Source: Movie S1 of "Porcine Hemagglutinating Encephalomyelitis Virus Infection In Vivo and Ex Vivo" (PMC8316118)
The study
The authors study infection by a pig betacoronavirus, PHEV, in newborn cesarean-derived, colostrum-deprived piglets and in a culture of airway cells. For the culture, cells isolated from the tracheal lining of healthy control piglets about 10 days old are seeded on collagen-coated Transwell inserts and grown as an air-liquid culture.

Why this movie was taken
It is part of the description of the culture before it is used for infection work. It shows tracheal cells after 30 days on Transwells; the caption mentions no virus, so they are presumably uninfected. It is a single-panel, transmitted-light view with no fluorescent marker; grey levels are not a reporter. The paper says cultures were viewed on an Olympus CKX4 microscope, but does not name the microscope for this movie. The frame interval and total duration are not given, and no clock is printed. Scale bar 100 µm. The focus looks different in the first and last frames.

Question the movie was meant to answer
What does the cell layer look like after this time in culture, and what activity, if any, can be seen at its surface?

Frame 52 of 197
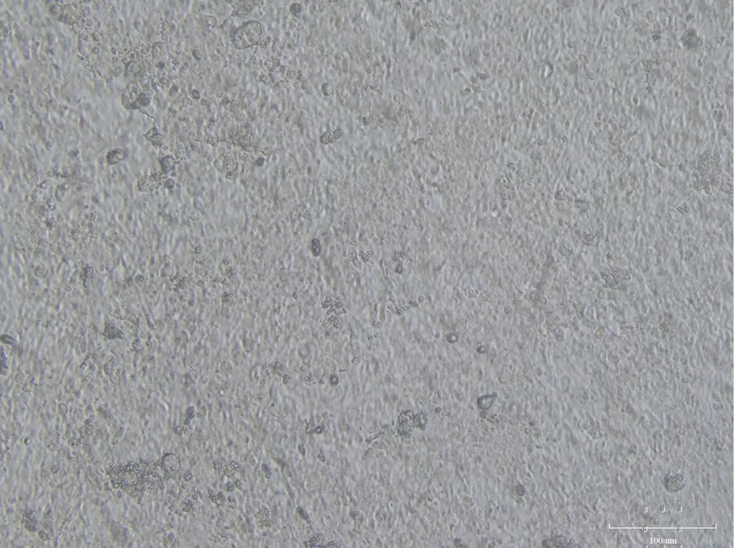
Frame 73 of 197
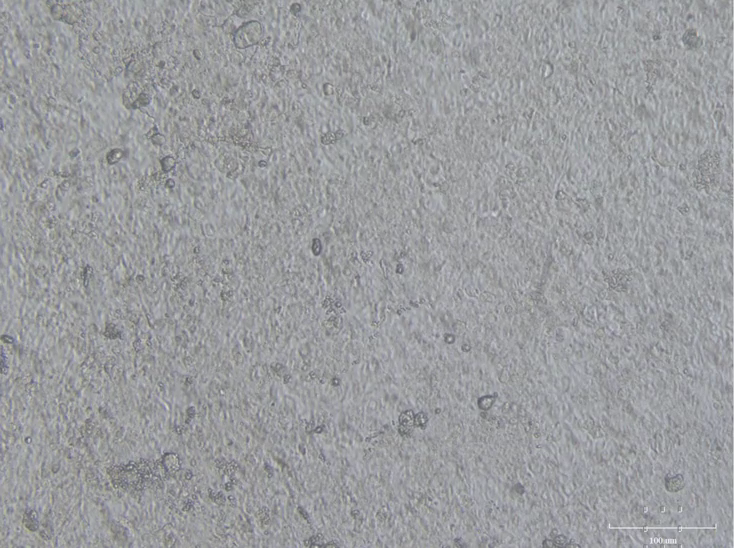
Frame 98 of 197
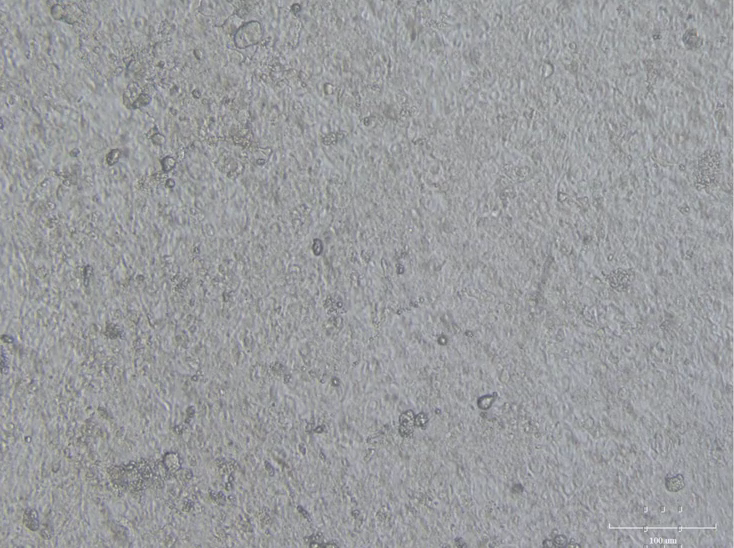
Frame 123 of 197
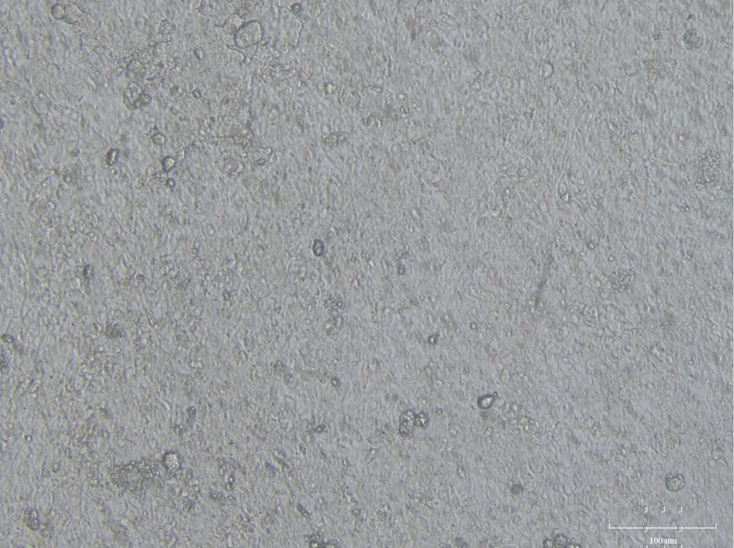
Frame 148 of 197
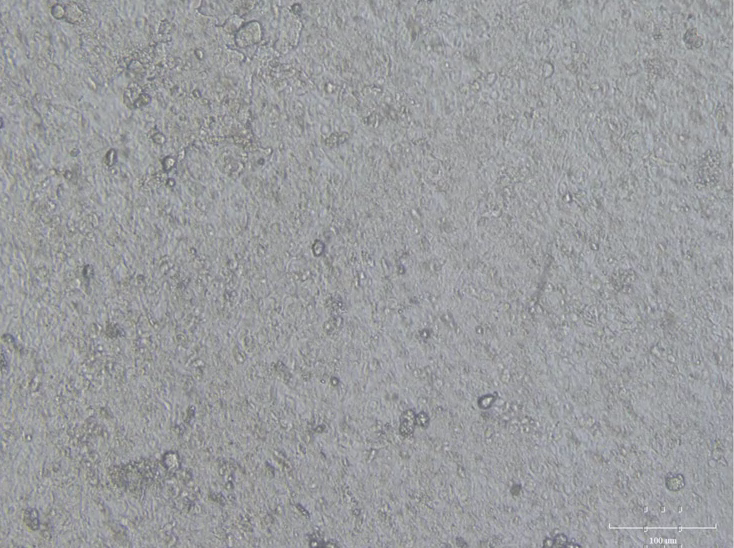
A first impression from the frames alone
Two neighbouring bodies turn the same way on separate loops, one ahead of the other. Seen: one body heads along, then back, then across and finally returns, nearly closing a loop of about 20 by 25 µm by frame 170. Its neighbour, slower at first, appears to go through the same order of headings in the same rotational sense tens of frames later, and by frames 174-197 it is bending back on its course. Their headings differ at any one moment, and the heavy clumps nearby stay put, so stage motion or one uniform current does not explain the paths. Established: ciliated airway cultures can drive small local swirls. Inference: neighbouring swirls over separate groups of ciliated cells are the simplest reading. Two touching swirls of the same sense need a shear or stagnation zone between them, so another option deserves a test: the bodies may be shed ciliated cells or ciliated fragments that propel themselves, because chiral swimmers near a surface trace same-handed circles. A slow, unsteady passive current also remains possible.

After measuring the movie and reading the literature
Two particles turn above cultured pig airway cells
On a layer of pig windpipe cells, one small body travels round a closed loop about 23 µm wide and its neighbour follows a separate curved path turning the same way, which is most simply explained by small whirlpools made by beating cilia, although this movie cannot show what drives them.

What cannot be tested comes first. There is one movie, with no clock, no tracer beads and no view of cilia on or under the moving bodies. The cause of their motion is therefore untested.

The paths are real, with corrections. I removed about one pixel of drift and the repeated file frames. One of the two named bodies, B, travels clockwise round a loop of about 22 by 24 µm; anchor-free tracking at three window sizes and tracking backward from frame 172 agree. The other, A, turns clockwise too, but ends 28 µm from its start. Its turn is 151° by frame 172, and the remainder relies on blurred frames beside a bright fixed spot. So the title "separate loops" fits one of two. From about frame 80 to 180 they move in nearly opposite directions while landmarks stay put, which excludes stage motion and one uniform current. The delay of about 60 frames is only descriptive.

My first reading leaned on B retracing its own loop. The check is mixed. B passes within half a micrometre of an earlier position, but of six samples within 2 µm of the first track, heading agrees to about 32° in three and differs by 62-71° in three. The second lap begins tighter, and focus is poor by then. This neither proves a steady swirl nor excludes a swimmer.

Handedness is also thinner than it looked. Of three bodies with a stable turning sense, two turn clockwise and one, C, counterclockwise; C's arc is small and its appearance changes with focus. A fourth candidate gave opposite signs with different windows and is withdrawn. A static control gave a false turn of 214° when small jitter was counted, so turns are now measured only over real steps.

Rapid flicker is patchy: one clump alternates almost image by image early on, weaker later, and a quiet corner does not. Beating cilia are the natural inference. No sharp peak appears at the loops.

The paper uses the movie for cilia development only; the text passages read, Figures 1, 6 and 7 and the supplement report no swirling. Human bronchial cultures show cilia-driven swirls from 10 µm radius upward, of both senses (PMC5799192). B's loop, about 11 µm in radius, fits. I put small cilia-driven swirls at about 60%, self-propelled shed ciliated cells at about 20%, and the rest on unsteady local currents, tethering or artefact. If it is a swirl, what is new is only a porcine example. Beads at the same spots at a known frame rate would decide.

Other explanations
1) Self-propelled shed ciliated cells or fragments, about 20%. FOR: isolated movers; A and B turn the same way (2 of 2 named); B's outline varies; the tighter second lap does not need a fixed flow; larger airway-derived ciliated bodies (30-500 µm) swim in loops (PMC10811512). AGAINST: C turns the other way (1 of 3; weak, and handedness may differ between bodies); no cilia seen on A or B.
2) Slow unsteady current varying over tens of µm, about 12%. FOR: B's second lap differs from its first; A speeds up with time. AGAINST: a single uniform current is excluded by opposed headings; a spatially varying one is not.
3) Bodies tethered to mucus strands, about 5%: no strand identified, not excluded.
4) Focus or stage artefact for the main paths, about 3%: drift is about 1 px and controls stay within about 4 µm against 22-28 µm paths. Focus does spoil frames after about 178 for B and 170 for A.

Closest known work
PMC5799192 (opened, passages read), nearest: human bronchial cultures; beads and mucus circulate in domains from 10 µm radius to the whole chamber, clockwise and counterclockwise swirls coexist, tied to circular order of ciliary beating. Left as new: only a pig example with incidental bodies, without proof of cause.
PMC8694173 (opened, passages read): day-27 pig ALI-PRECs with ciliary movement and movies; passages read do not describe swirls.
PMC10811512 (opened, passages read): self-propelled human airway-derived spheroids, 30-500 µm, some circling. Differs in size and deliberate construction.
PMC7242329, PMC12030231, PMC13435718 seen in search results only, not opened.

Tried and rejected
Body D (x308,y220) as a second counterclockwise mover: withdrawn. Its turning sign changes with window size (+64°, +79°, -93°).
Body C's -309°: corrected to -210 to -230° forward and -288° backward with a 3 px step gate; sign stable in all runs, size not.
Ungated net turn as a measure: rejected, because the static pear-shaped body gave +214°.
"B retraces its first lap": narrowed, 3 of 6 close samples agree in heading.
Oval body rotation: not used; small displacement and unstable turn (-28 to -127°).
Shared lag as coupling: rejected, any steady same-sense turning gives it.
Static specks as flow tracers: rejected, apparently in the layer (inference).
Beat frequency in Hz: impossible without a clock.

